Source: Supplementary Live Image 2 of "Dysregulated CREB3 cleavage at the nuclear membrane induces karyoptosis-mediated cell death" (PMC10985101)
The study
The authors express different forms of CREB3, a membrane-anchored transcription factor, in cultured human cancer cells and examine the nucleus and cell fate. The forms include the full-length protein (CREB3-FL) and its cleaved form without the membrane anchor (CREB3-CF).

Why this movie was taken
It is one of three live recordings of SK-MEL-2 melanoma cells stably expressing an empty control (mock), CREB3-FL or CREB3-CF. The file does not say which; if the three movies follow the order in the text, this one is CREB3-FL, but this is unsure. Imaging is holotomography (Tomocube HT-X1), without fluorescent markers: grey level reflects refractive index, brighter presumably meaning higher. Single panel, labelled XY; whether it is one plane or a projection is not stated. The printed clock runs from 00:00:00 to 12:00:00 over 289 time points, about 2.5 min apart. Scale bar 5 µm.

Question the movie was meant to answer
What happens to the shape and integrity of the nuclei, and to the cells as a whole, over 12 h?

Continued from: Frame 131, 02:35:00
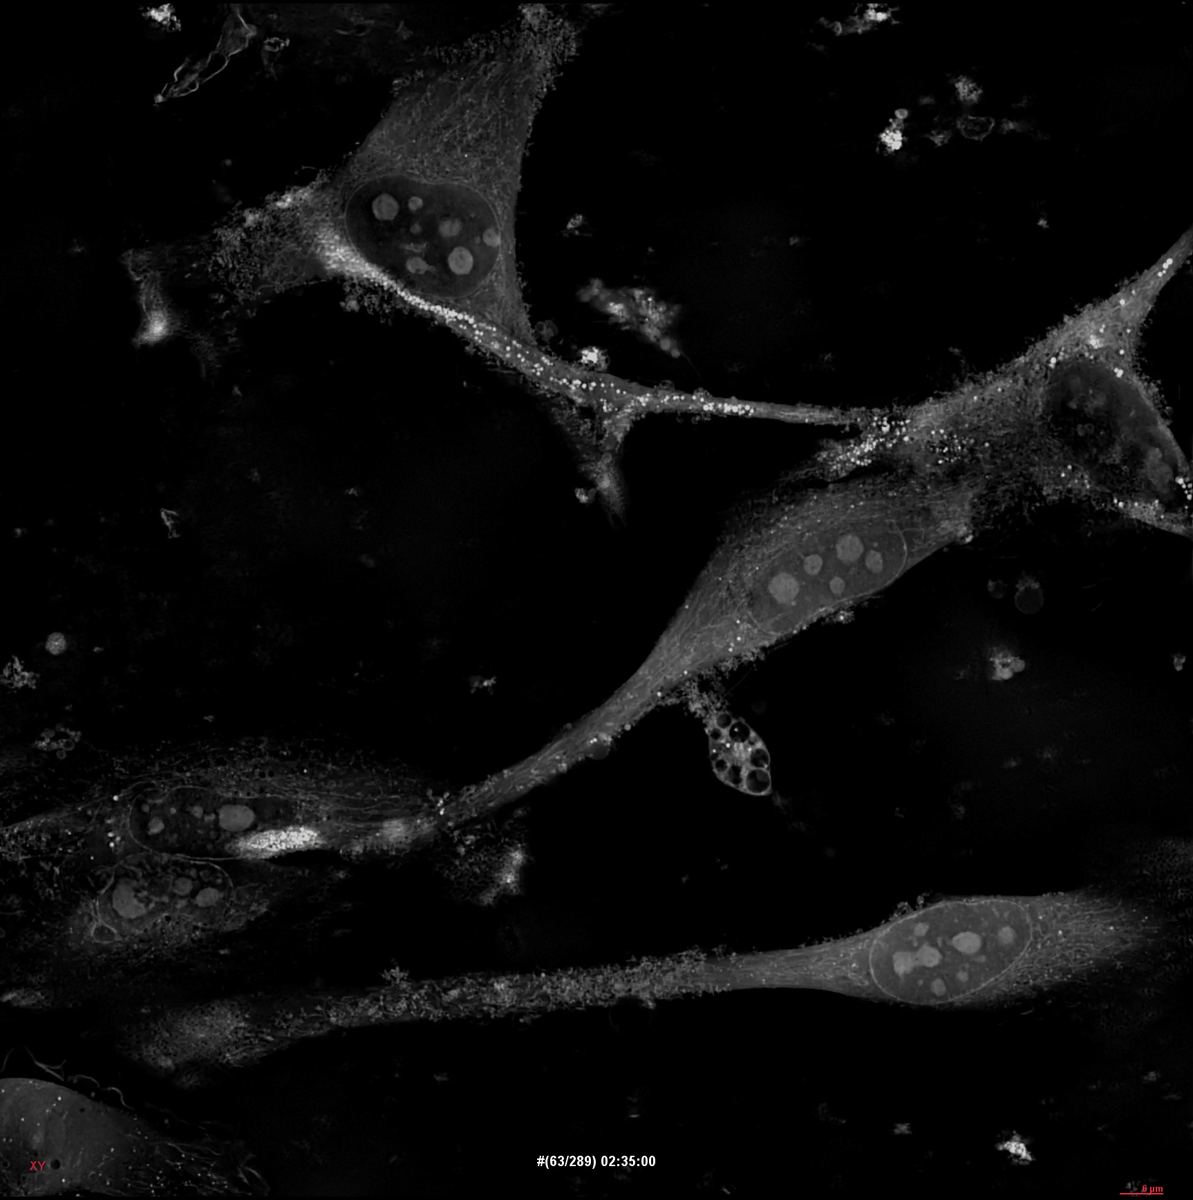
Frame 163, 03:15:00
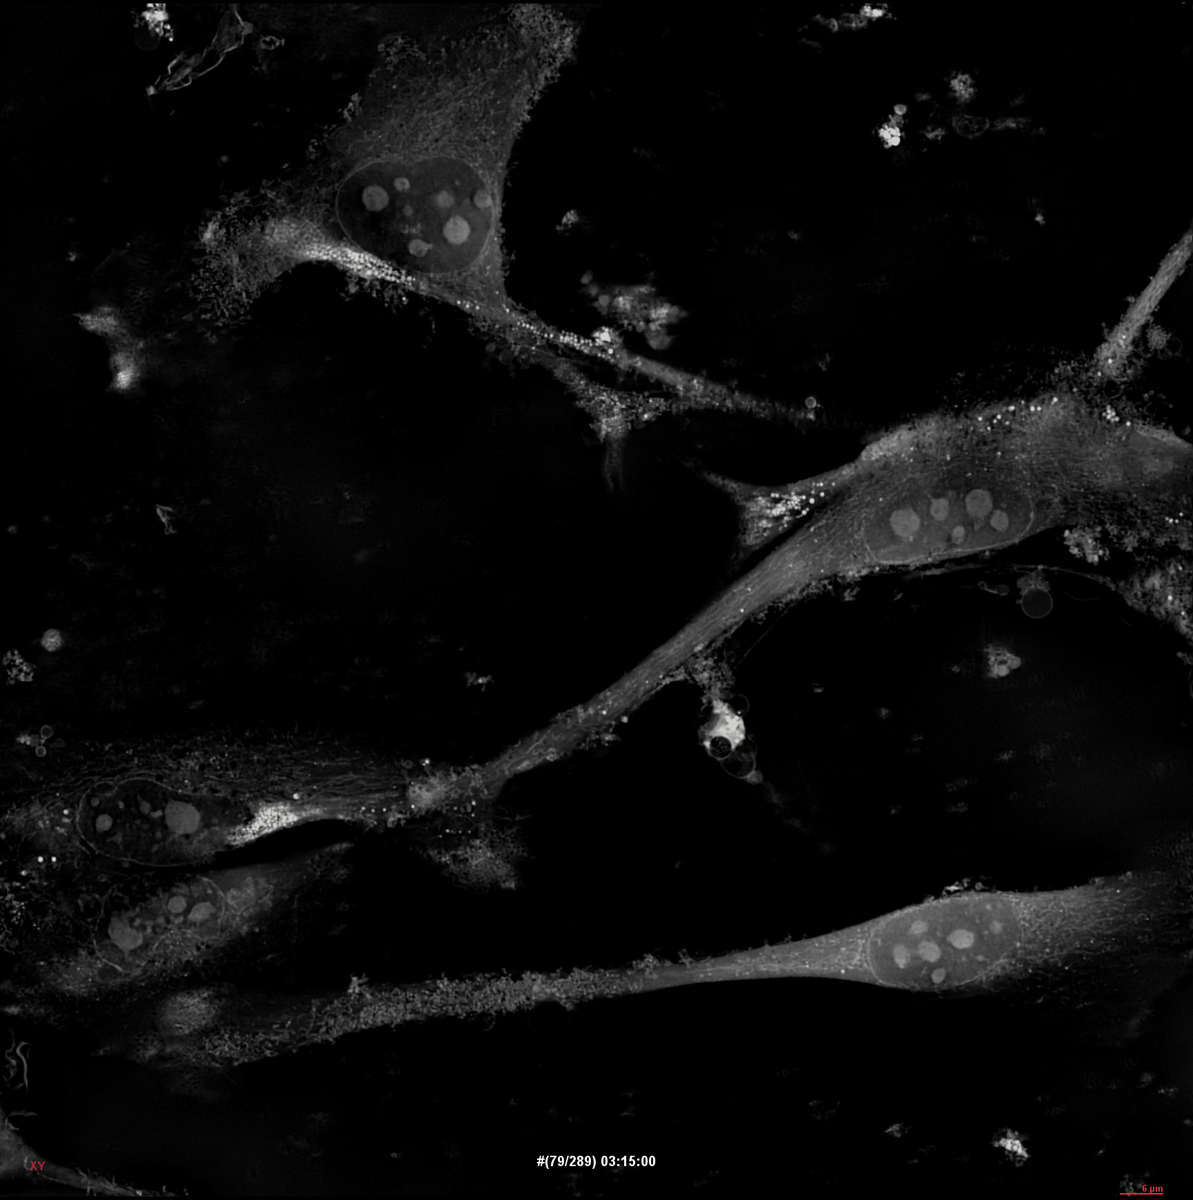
The central cell now moves its nucleus strongly toward its upper neighbour: it travels about 15 µm, mostly after 02:47, while the cytoplasm behind narrows into a long, still-attached tail. Its smooth rim and ordered nucleoli argue against mechanical damage. The triangular cell's nucleus turns about 15° and may have a shallow dent, without visible rupture. The upper nucleus becomes too obscured to judge.

The strand between the triangular and upper cells thins and largely separates near the upper cell around 02:55, staying with the triangular cell. It is therefore probably that cell's own process, contrary to my earlier reading, unless a severed tail was left behind. The upper cell's granule-packed stump re-spreads into a pointed fan.

The vacuolated fragment collapses between 02:47 and 02:55 into a dense core with protruding vesicles, supporting failure rather than recovery. A granule-rich cell briefly appears beside the upper cell from about 02:42; it could be the lost compact cell, leaving that cell's death unproven. In the lower-left, the nucleus slides clear of the dense body.

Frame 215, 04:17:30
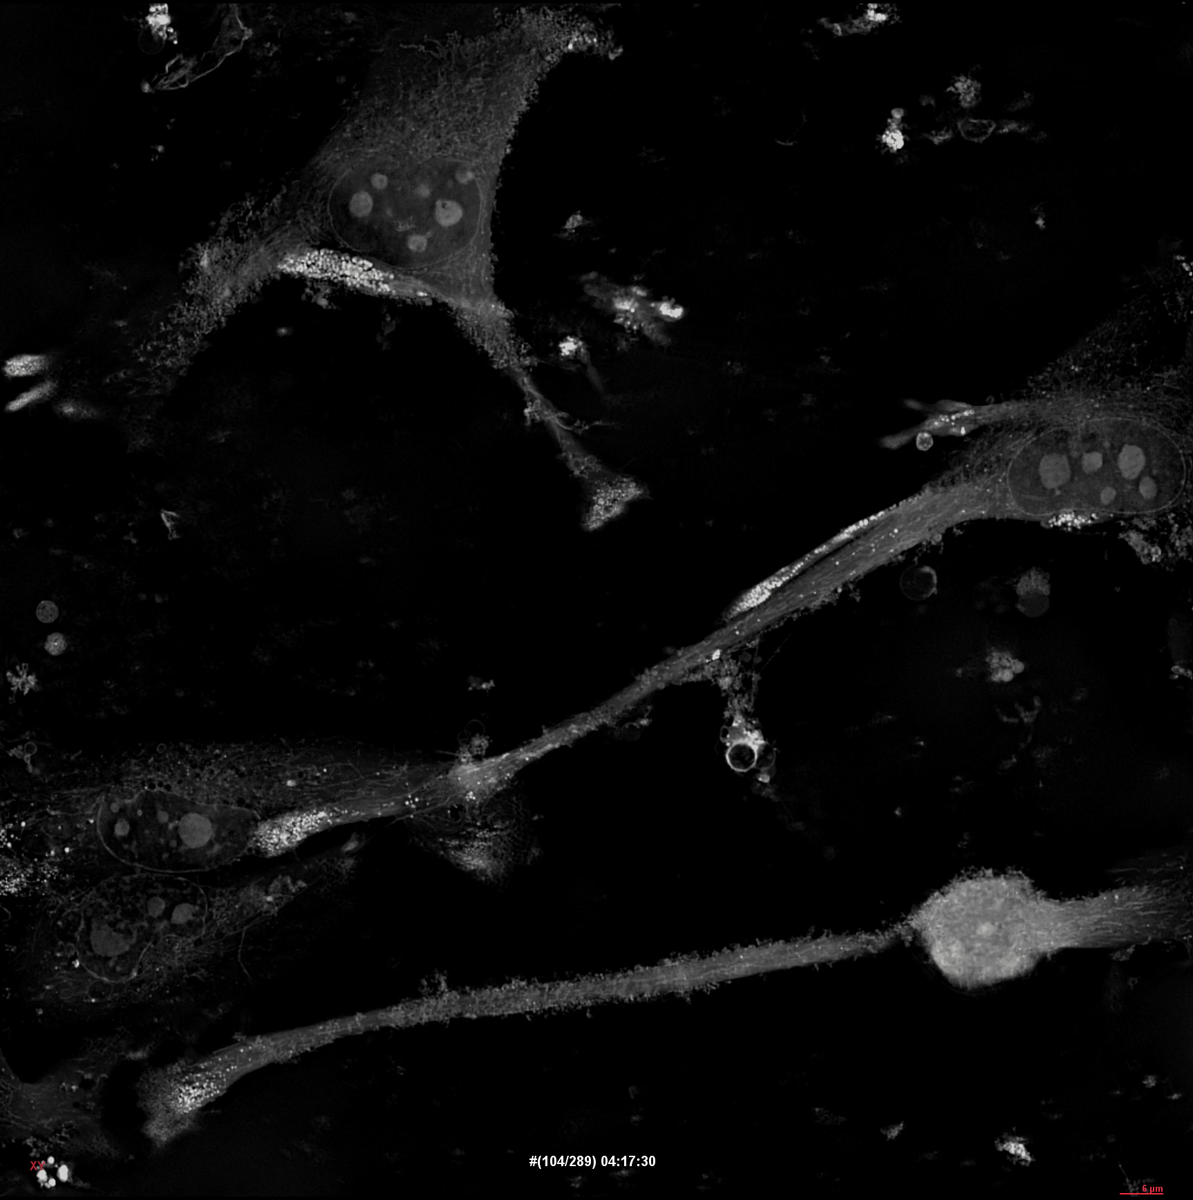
The lowest cell abruptly rounds up and takes its nucleus apart, the largest nuclear change so far. Its nucleus still has a continuous rim and distinct nucleoli at 04:07. From about 04:12 the nucleoli shrink and fade one after another while the nuclear outline can still be followed; by 04:17 the body is compact, uniformly granular and denser, with no clear rim and only one faint nucleolus-like spot. Nucleoli dissolving before the outline goes, in a cell that is rounding, fits entry into mitosis better than a mechanical rupture, where nucleoli would be expected to outlast the break. No condensed chromosomes are evident, however, so a contracting, dying cell remains possible; rounding may also have put the rim out of focus. The long tail stays attached, so the cell has not simply detached.

The central nucleus, by contrast, advances about 17 µm with its rim and nucleoli intact. The triangular cell's strand disappears by about 03:55 as its other branch lengthens into a granular foot; its nucleus turns about 15°, and the possible dent is no longer clear, favouring reversible deformation. The upper cell's fan collapses into a strand along the central cell. The failing fragment now holds one large vacuole.

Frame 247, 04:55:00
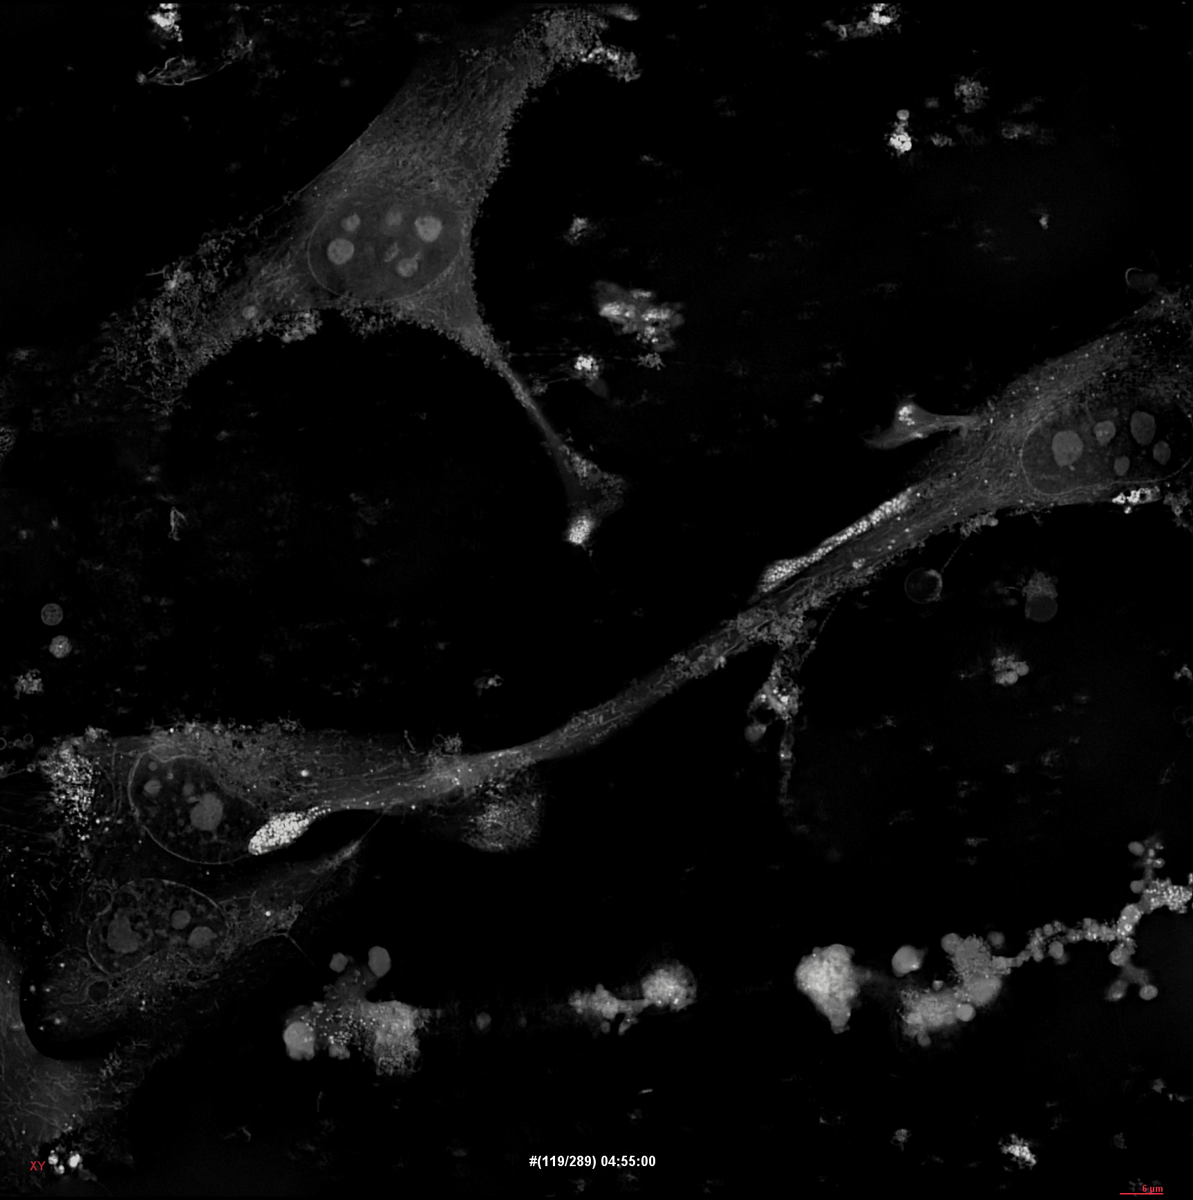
The lowest cell completes its rounding and then divides. By 04:22 its processes have thinned beside a spherical body, which stays whole and largely unblebbed until about 04:42 while the stranded tail shortens and the forward process beads. At 04:45 the sphere is drawn out into a dumbbell with one furrow, and by 04:47 it is two bodies; by 04:55 rounded blebs cover several pieces and the process remnants. About 25 min as a sphere followed by elongation and a single cleft is the course of mitosis and cytokinesis, in which cortical blebbing near the poles is known. Apoptotic cells usually bleb and fragment without that intermediate.

No chromosomes or daughter nuclei are resolved, part of the cell may lie outside the plane, and the later pieces are unequal, so respreading with nuclei would still have to confirm it.

The other traceable nuclei show continuous rims and distinct nucleoli, so whatever happened is confined to this cell. The triangular cell's nucleus moves about 5 µm as the dense granular band beside it disperses. The failing fragment's large vacuole is partly capped by a dense bleb after 04:45 while its core stretches into a granular strand; the vacuole itself is not clearly lost.

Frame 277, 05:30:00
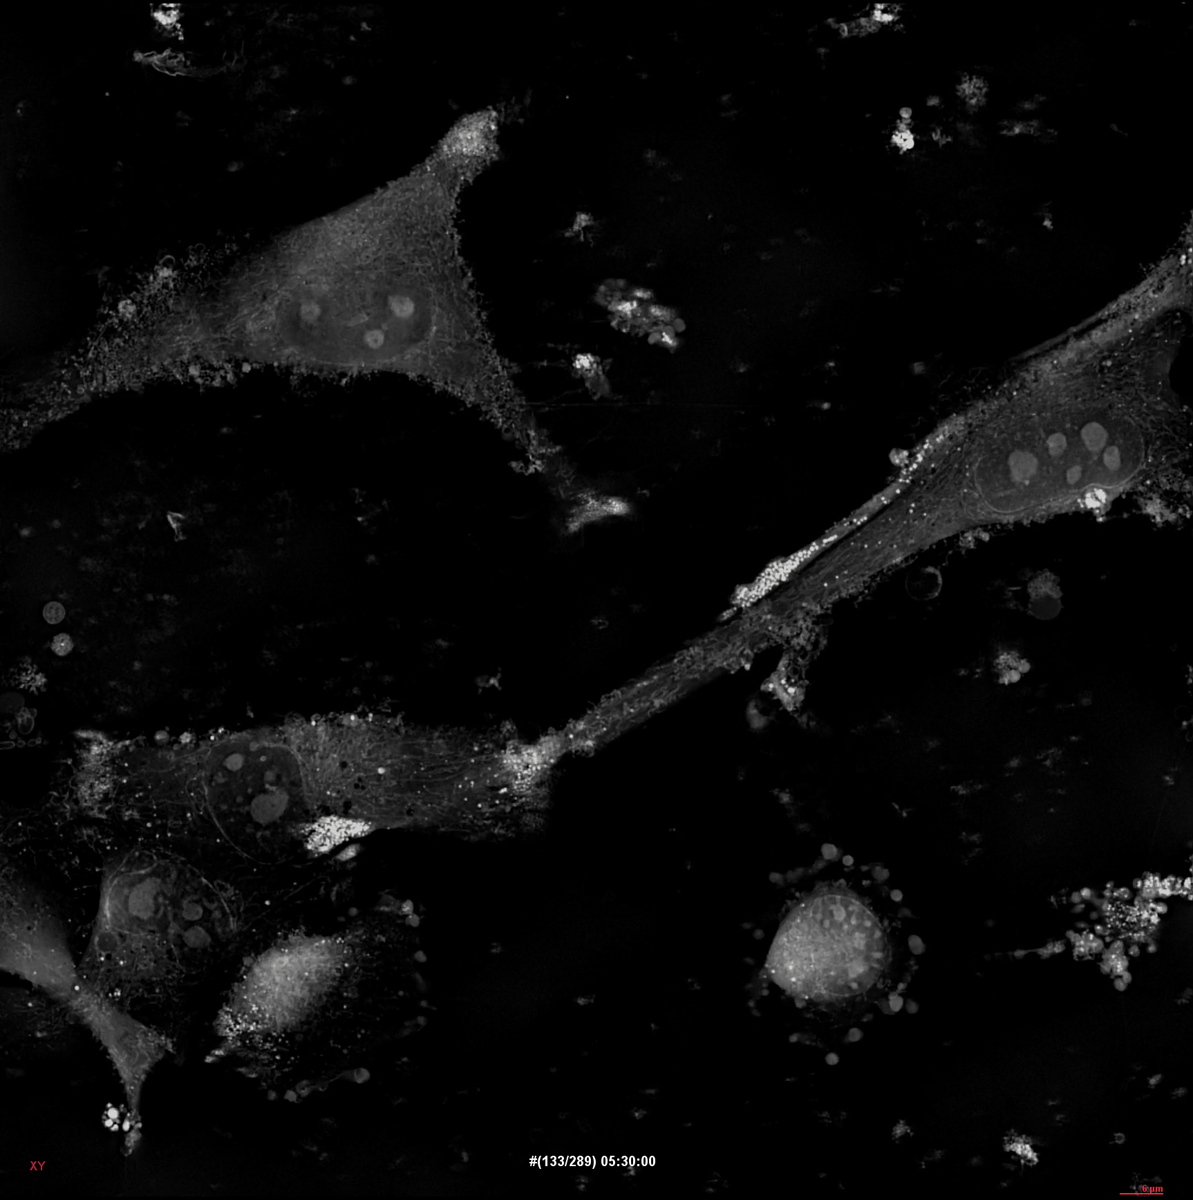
The lowest cell's two halves now behave as daughters. By 05:00 its scattered masses have consolidated into two bodies about 60 µm apart, each initially ringed by blebs, which fits daughter cells recovering from cytokinesis; apoptotic fragments would be expected to remain separate. The left body settles at the far end of the mother's stranded tail, flattens to a granular patch around 05:12, then re-forms and elongates into an oval. The right stays spherical, but from about 05:15–05:25 shows a curved rim around several dense spots, probably a reassembling nucleus with nucleoli. Chromosomes were never resolved, so two surviving fragments cannot be strictly excluded. The beaded remnant of the old forward process persists.

The triangular cell releases its upper arm abruptly around 05:20–05:25, recoiling about 15 µm to a granular stump while its opposite arm extends. Its nucleus shifts about 10 µm and its rim fades, probably because the contracting cell thickens and lifts it out of focus. The central nucleus drifts back about 6 µm, rim intact. The upper of the lower-left nuclei advances about 8 µm. Its lower neighbour's cell becomes angular beside the incoming cell, but that nucleus already had its notch and round edge bodies at least two hours before, so contact with the newcomer did not cause them; no rupture is clear.

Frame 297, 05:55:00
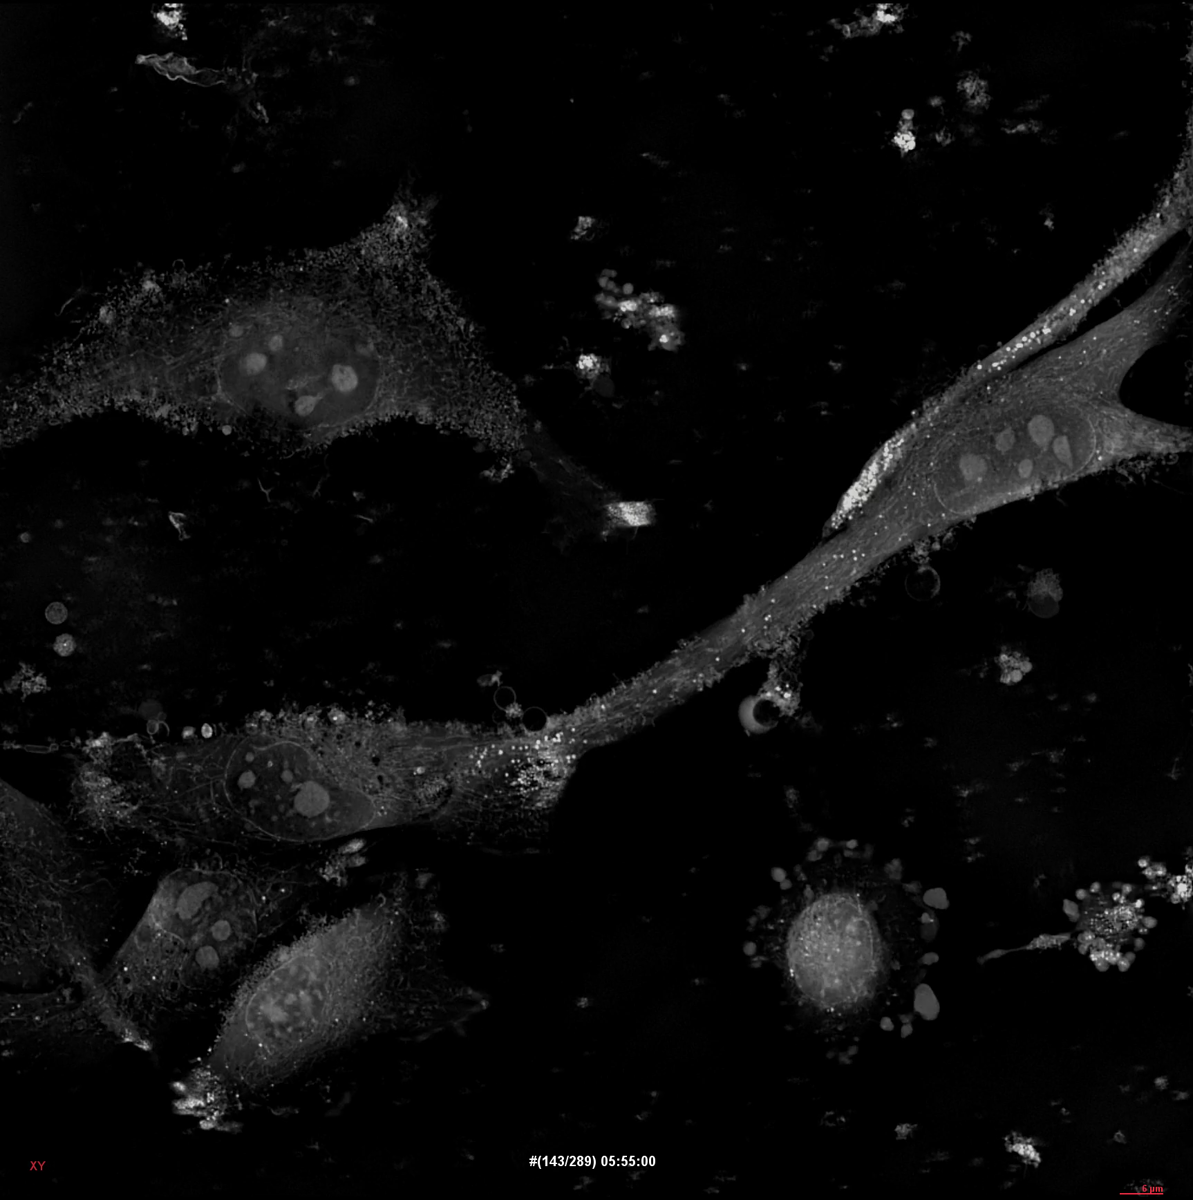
The cell born on the left of the division is re-entering interphase, which strengthens the case for mitosis over apoptosis. It spreads into a spindle and now shows a paler nuclear area with several irregular, dense bodies and part of a rim, fitting a rebuilt nucleus with nucleoli that are known to coalesce in early G1. Its partner lags: it stays a compact, granular oval ringed by blebs, some now larger. Its nuclear rim is fainter but a curved part of it can still be followed, so slow respreading is more likely than early failure.

The triangular cell draws its upper stump in another 13 µm or so and flattens, and its nucleus slides about 11 µm away from that arm. Its nuclear rim sharpens again, supporting the earlier fading as defocus rather than rupture.

The upper cell's granule-packed tail retracts about 15 µm along the central cell, which divides its front into two tense arms while its nucleus drifts back another 5 µm, rim intact. The upper of the lower-left nuclei shows a continuous rim tapering to one end, suggesting stretch without breakage. The dense body below it thins and largely disappears.

